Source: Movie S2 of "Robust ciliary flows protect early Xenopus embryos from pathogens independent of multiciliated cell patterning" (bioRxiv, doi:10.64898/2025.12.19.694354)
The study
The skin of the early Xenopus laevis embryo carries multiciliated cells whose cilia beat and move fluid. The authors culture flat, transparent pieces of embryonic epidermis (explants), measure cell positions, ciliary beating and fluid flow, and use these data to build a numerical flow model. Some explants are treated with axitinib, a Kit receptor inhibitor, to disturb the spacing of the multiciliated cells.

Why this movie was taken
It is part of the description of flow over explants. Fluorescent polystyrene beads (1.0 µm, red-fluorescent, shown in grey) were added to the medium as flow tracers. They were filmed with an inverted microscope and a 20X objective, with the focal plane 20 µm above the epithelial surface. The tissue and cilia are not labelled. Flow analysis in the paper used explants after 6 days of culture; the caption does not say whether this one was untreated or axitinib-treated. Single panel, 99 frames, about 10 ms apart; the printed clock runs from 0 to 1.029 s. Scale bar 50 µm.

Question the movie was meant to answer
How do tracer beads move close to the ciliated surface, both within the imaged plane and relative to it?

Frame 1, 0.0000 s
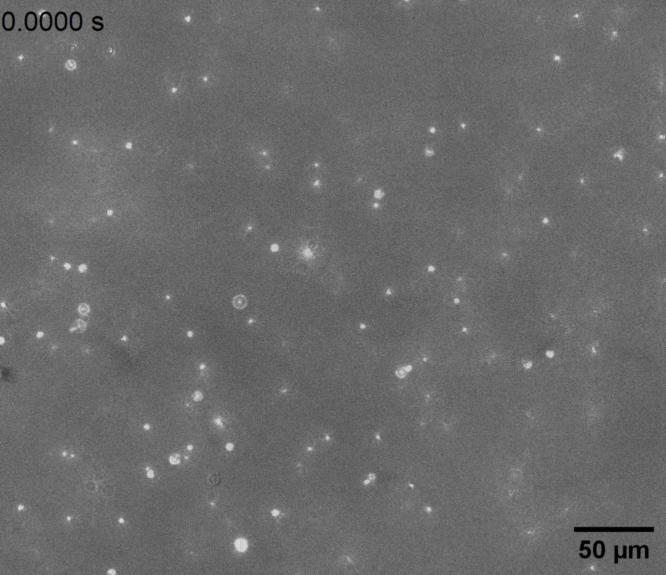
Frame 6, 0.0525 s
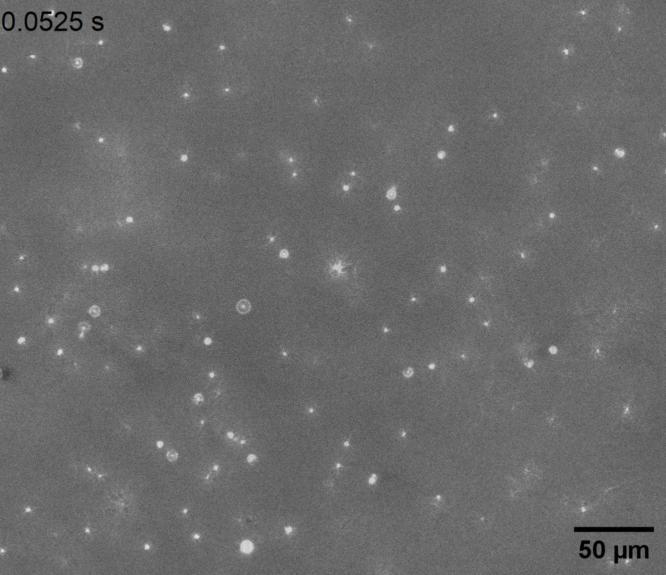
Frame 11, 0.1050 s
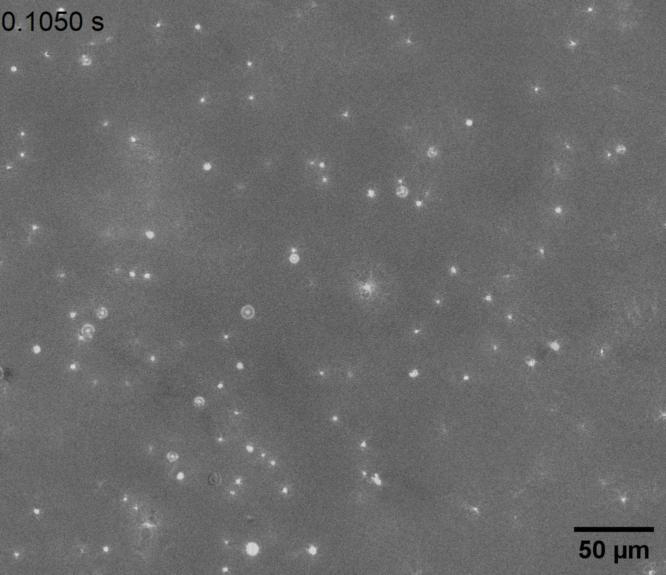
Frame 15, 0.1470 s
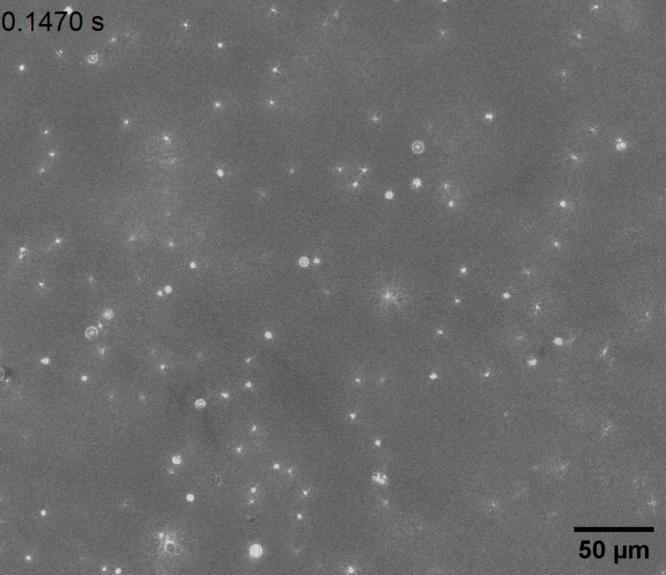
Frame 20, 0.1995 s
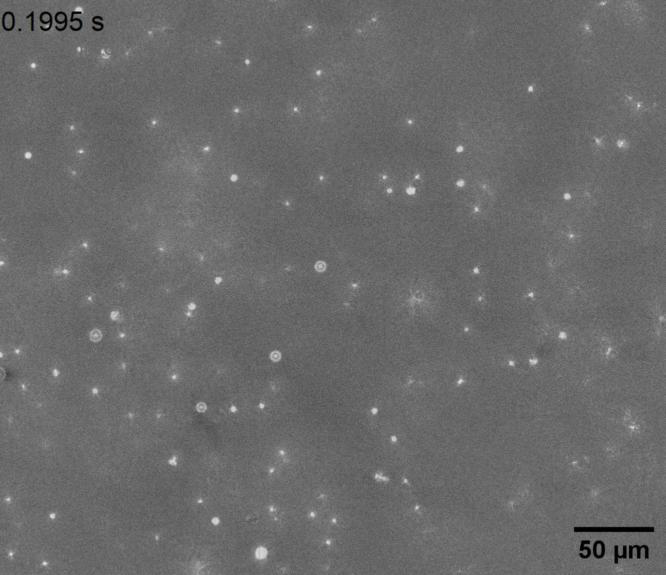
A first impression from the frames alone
A loose cloud of beads crosses the field as one body, smoothly and without being sheared apart. A diffuse haze in the upper left moves steadily sideways. By about frames 37-61 it resolves into a knot and string of points around a starburst, and at frame 99 it is still recognisable on the right. By eye on the contact sheets it covers very roughly 250-280 µm in one second, close to the median stream speed, with no obvious stop-start motion. Elsewhere, overlapping beads separate within tens of ms. Inference: the beads may be held in a mucus strand or raft secreted by goblet and small secretory cells, which is what this epidermis normally transports. Alternatively, they may share one thin layer far enough from the cilia that pulses and shear are damped. Its change from haze to points also suggests a slow approach to the focal plane by the whole group. The notes describe starbursts but not this coherent body.

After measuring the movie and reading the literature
A drifting bead crowd deforms like its surroundings
A hazy crowd of tracer beads does cross the field in one second, but most bead pairs measured inside it change their spacing about as much as unconnected pairs do, so it is more likely a chance crowd carried by the flow than beads held together in mucus.

The skin of the early Xenopus embryo carries beating cilia and mucus-secreting cells, so tracer beads travelling together might reveal a piece of mucus being hauled along. The first reader saw such a group and proposed a mucus raft or a quiet layer.

What went against my reading comes first. If the beads are free, a patch released in the flow measured from other beads should follow the haze. It does not: the haze is faster (304 against 248 µm/s), and the predicted end is 123 px off. Pooling heights could cause this, but the halo-matched field was too sparse to test it. Carriage by the flow at the cloud's own height is therefore inferred.

The patch is real. One haze is followed through 99 of 99 frames, about 283 µm in 1.03 s, with no repeated frames. In mid-movie it resolves into roughly a dozen beads.

It does not behave as one stiff body. Of 20 compact bead pairs near its centre, 15 change spacing by more than 3 px within 0.126 s, against 66 of 80 fast pairs elsewhere; median change is 16% (interval 10-28%) against 20% (15-24%). Relative displacement gives the same answer. One pair closes from 20.8 to 2.6 µm in 0.25 s. This meets the first reader's own refutation criterion, with two limits: membership is by nearness in the image, and the sample would miss a slight stiffening.

Nor is it clearly special. Its haze persists better than the median bright patch but within their range. Beat-band wobble in 9 cloud tracks equals that in 70 others. It sharpens mainly where beads in general are sharpest. Detected crowding is within chance in 10 of 11 sampled frames; frame 29 is at the 5% edge.

The source paper cites this movie for mostly in-plane paths with occasional vertical displacement. Its profiles are fastest near 40-60 µm, so a faster layer could explain the speed excess, and its model has alternating vertical flow. No cloud appears in Figs 1, 3, 4, 5, S5 or S7. The nearest paper opened simulates passive tracer patches being stretched over cilia; nothing mechanistic is left as new. Mucus bundles in pig trachea lag the bead flow; this cloud does not.

Best reading: free beads that happened to be crowded, carried passively (about 78%). A very soft mucus wisp remains possible; no mucus was labelled. Movie S1 has no flow tracers, so repetition is untestable.

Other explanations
1. Beads in a very soft, deformable mucus strand or raft: about 14%. For: haze aspect ratio stays 1.7-2.4 from frame 25, the point pattern is recognisable over frames 31-64, the path differs from pooled free beads, median pair change is slightly lower than controls with wide overlap, and the epidermis secretes mucus. Against: pairs deform like controls; the cloud does not lag, whereas stained mucus bundles in pig trachea do. Untested: mucus stain, washing, mucolytic.
2. Rigid aggregate: under 2%; against it, 15 of 20 pairs change beyond 3 px, unless most of those beads are not members.
3. A specially quiet layer: about 4%. A shared height is part of the best explanation; extra damping was looked for and not seen in 9 tracks.
4. Display or optical artefact: about 2%; no duplicates or brightness steps, and the patch travels with the flow.

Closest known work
Nearest: PMC12779159 (opened in part): simulated patches of passive tracers over cilia are stretched, rotated and mixed in Newtonian fluid. Same passive-patch behaviour; a simulation, with no haze or depth effect. Left as new: only a single real example, with no new mechanism.
PMC7616087 (opened in part): Xenopus skin ciliary flow with tracers, pulsatility below 10%. Same tissue; no bead cloud in the passages read.
PMC5596833 (opened in part): pig tracheal mucus bundles move about 0.3 mm/min against about 1 mm/min for beads. Differs: the cloud here does not lag.
PMC11514049 (opened in part): mucin forms secreted by Xenopus tropicalis tadpoles; no moving raft in the passages read.
PMC5510807 (opened in part): beads near beating nasal cilia; no cluster analysis in the passages read.
PMC5678121 (not opened): title and opening only, particle-tracking OCT on Xenopus skin.

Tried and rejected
Passive advection of the patch: failed to match the path in the pooled, compact and low-halo fields; the halo-matched field was too sparse. Pair statistics over all defocus classes mix slow discs with fast beads and were not used as the control; halo-matched pairs were too few (11 against 13 windows at 30-60 px). Backward linking of resolved points mostly fails before frame 30 (median first frame 40), so identity of early haze and late points rests on the continuous haze path, not on individual beads. Haze-contour area in frames 1-13 is unreliable because the contour merged with a lower band. The haze path was smoothed, so it cannot test pulsing.

